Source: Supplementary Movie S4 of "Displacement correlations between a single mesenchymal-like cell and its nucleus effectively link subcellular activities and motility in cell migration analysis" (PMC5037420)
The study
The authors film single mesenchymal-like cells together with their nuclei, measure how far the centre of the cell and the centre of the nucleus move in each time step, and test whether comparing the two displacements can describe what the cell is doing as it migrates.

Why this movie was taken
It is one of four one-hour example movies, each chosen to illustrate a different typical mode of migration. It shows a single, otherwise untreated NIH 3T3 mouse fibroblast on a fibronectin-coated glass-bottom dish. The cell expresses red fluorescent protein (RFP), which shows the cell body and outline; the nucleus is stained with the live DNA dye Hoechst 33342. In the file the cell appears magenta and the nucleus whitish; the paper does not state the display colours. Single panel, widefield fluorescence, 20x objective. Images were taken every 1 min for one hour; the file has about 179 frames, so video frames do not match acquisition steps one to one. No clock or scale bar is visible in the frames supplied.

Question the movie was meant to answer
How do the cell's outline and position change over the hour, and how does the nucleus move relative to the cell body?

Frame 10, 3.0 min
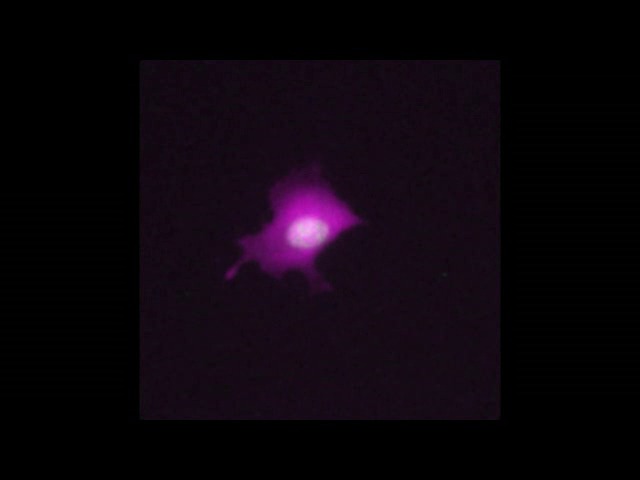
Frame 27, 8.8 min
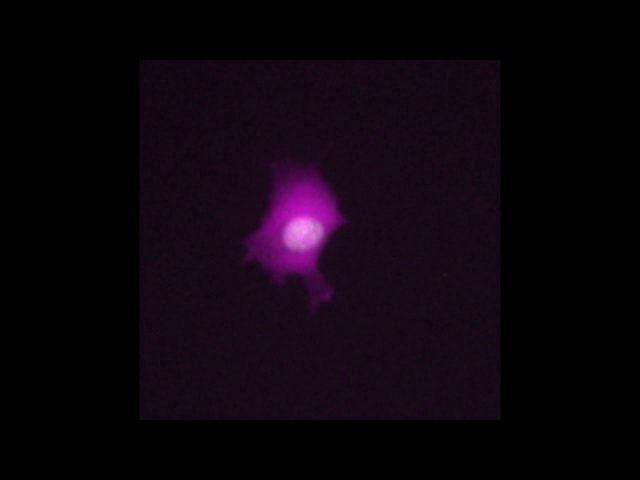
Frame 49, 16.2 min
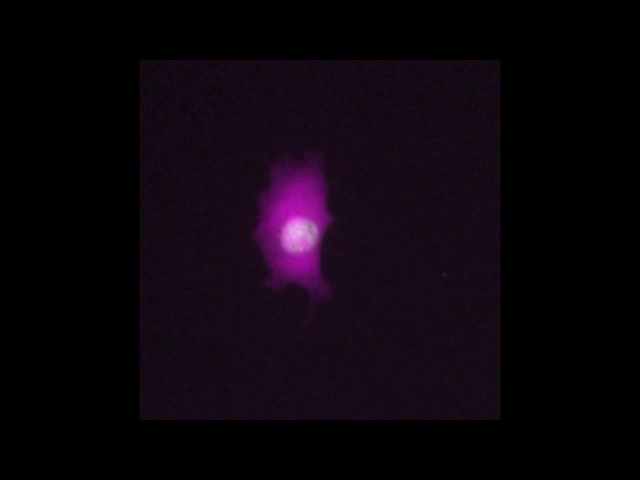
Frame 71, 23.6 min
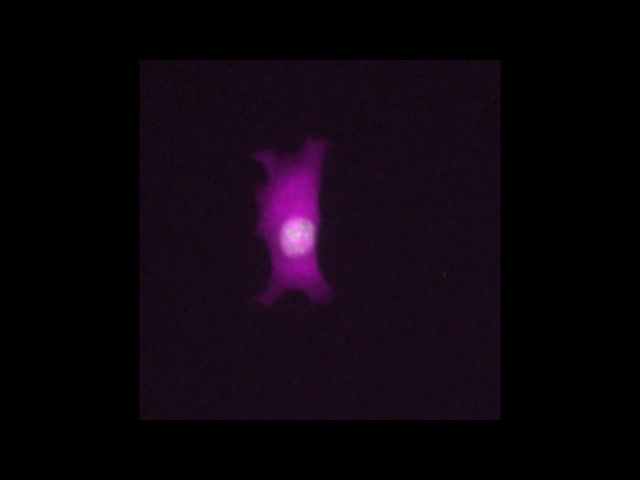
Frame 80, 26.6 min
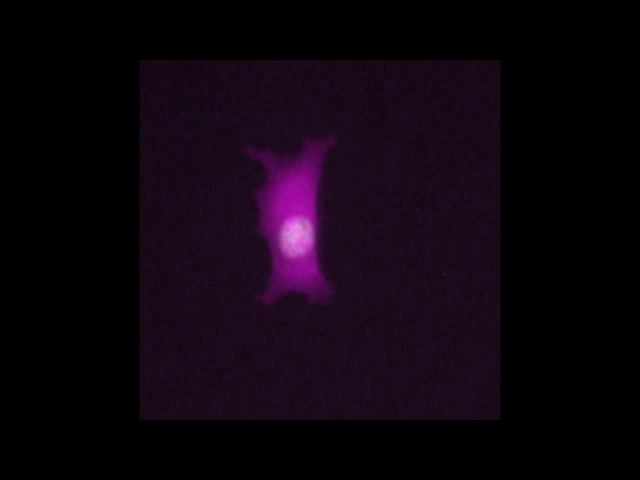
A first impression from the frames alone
The nucleus reorients in two stages: its outline turns with little internal rotation, then its interior rotates with little outline change. Seen: the nucleus starts as an oval along the original cell axis, is nearly round by about 15-16 min, and becomes an oval along the new axis from about 22 min. Over this period its internal Hoechst/RFP texture turns much less than the outline. A texture patch on the side facing the old pointed end then moves toward the arm-facing end of the nucleus between about 24 and 41 min, while the outline stays elongated along the cell. Passing through a round stage argues against simple rigid rotation. Inference: moving margins or lateral compression first reshape the nucleus, and a slower torque later turns its contents while the shape stays imposed by the cell. Established knowledge: fibroblast nuclei can be reshaped by moving cell edges and rotated by cytoskeletal forces through LINC complexes. What may be less often described is this order within one nucleus during a right-angle change of cell axis. Centroid displacement alone would miss both processes.

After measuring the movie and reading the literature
Nuclear outline runs ahead of its contents
In one turning fibroblast the nucleus passed through a nearly round shape and became an oval along the cell's new axis while its contents rotated by about 50 degrees, so that the outline's axis ran up to about 32 degrees ahead of the contents before nearly half of that gap closed.

What drives this nucleus is untested: the movie has no cytoskeletal label, no perturbation and no z data. What can be measured is how its outline and its contents turn, in one cell.

The first reader proposed two stages, outline first and contents later. The mismatch is real (1 of 1 nucleus); the staging is overstated.

The cell turns first: its RFP axis goes from 45 to 85 degrees between 3 and 9 min, then the body lengthens. The nuclear outline falls from an aspect ratio of 1.31 at 4 min to 1.12 at 16-20 min, then becomes an oval along the new axis, 1.36 by 40 min. Its axis goes from 13 to 66 degrees by 24 min and 80 by 40 min; the order survives a change of threshold, though angles at the round stage shift.

Hoechst texture, registered every 2 min, turns 22 +/- 1 degrees by 24 min and 49 +/- 2 by 40 min. The outline's lead peaks at 32 degrees near 26 min and settles at 18. Turning the texture with the outline fits poorly from frame 13 to 73 (0.48 against 0.78). But the contents rotate in both periods, at about 1.1 then 1.7 degrees per minute, and the outline keeps elongating in the second. Outline anisotropy changes along a nearly straight line, so a swift axis swing through roundness need not be a separate event. I favour overlapping stretch and rotation.

Several results limit this. Allowing the texture to strain helps across the round stage but adds almost nothing in frames 13-46, 46-121 and 85-121. A synthetic test shows long-range matches can read up to 9 degrees low. Net departure from rigid rotation is only about 18 degrees by 40 min, and tilt is not excluded.

Elsewhere, S1 and S2 nuclei stay elongated and turn as a unit; S3 barely turns. In S5 one of three large turns shows a lead of about 30 degrees that halves, in a mostly rigid turn; two do not. That is one clear and one partial case among four large turns in two cells.

The source paper, in the text passages and Figs 1-3 examined and the full supplement text, analyses centroids and reports no nuclear angle; Figs 4-6 and the S1-S2 images were not opened. Boundary-driven reshaping of nuclei is known (PMC8730821), and nuclear rotation is established knowledge. What remains is their comparison through one turn: a modest result, mainly a warning that nuclear axis angle is not nuclear rotation.

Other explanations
1. Two discrete stages, reshape then rotate (about 15%). For: outline/contents 53/22 then 14/27 deg, and faster rotation later. Against: 22 deg of contents rotation before 24 min; AR keeps rising afterwards.
2. Rigid rotation of the nucleus with its outline (about 5%). For: the net difference at 40 min is only 18 deg; 46-121 is not sharply against it. Against: AR falls to 1.12; frame 13 to 73 scores 0.48 when turned with the outline.
3. Ill-conditioned axis in a near-round nucleus makes the lead (about 5%). For: AR 1.12, axis shifts up to 14 deg with threshold at 20-23 min. Against: a lead of 20-30 deg persists at AR 1.2-1.3.
4. Tilt, focus or codec effects (about 10%). For: widefield, blended video frames, channel offsets near 27 and 51 min, flash at frames 79-85, compressed early frames. Against: texture contrast 0.194-0.197 over 3-40 min, area steady, step match about 0.9 or more over 5-41 min. Out-of-plane tilt cannot be excluded without z data.

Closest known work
Nearest paper opened: PMC8730821 (passages), a review of viscous nuclear shaping. Same: nuclear surface follows nearby moving cell boundaries; fibroblast nuclei go from elongated to circular when the cell widens beside them. Differs: passages read do not compare interior rotation with outline axis through a turn. Left as new: only that comparison, with its time course, in one nucleus.
PMC6373915 (opened, passages): nuclear major axis of mouse fibroblasts aligns with substrate wrinkles. Same: outline axis follows imposed direction. Differs: no interior markers in the passages read.
PMC5673577 and PMC4547341, primary papers behind the review: tried, not openable; they may contain closer data.
PMC7596055: listing only, stress fibres and nuclear reorientation under stretch.
From memory, not tested: work on nuclear rotation in 3T3 fibroblasts by dynein or actomyosin, and nuclear reorientation before migration. Searches did not retrieve them, which is not evidence that they lack this result.

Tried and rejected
Rejected: turning of texture with outline, frames 13-73; axis noise as the whole account, by thresholds 0.3-0.6; registration bias as the whole account, by synthetic rotations and strains; defocus, by texture contrast and area. Not used: texture after 50 min in S4; texture before about 4 min, heavily compressed; first S5 frame, mis-segmented. The 90-deg outline jump in S5 is axis ambiguity at AR 1.02-1.06; just before it (183-198 min) outline and contents moved the other way by 40 and 18 deg, which does not fit a simple outline-first order. The S5 turn at 345-375 min was judged from the plot only.

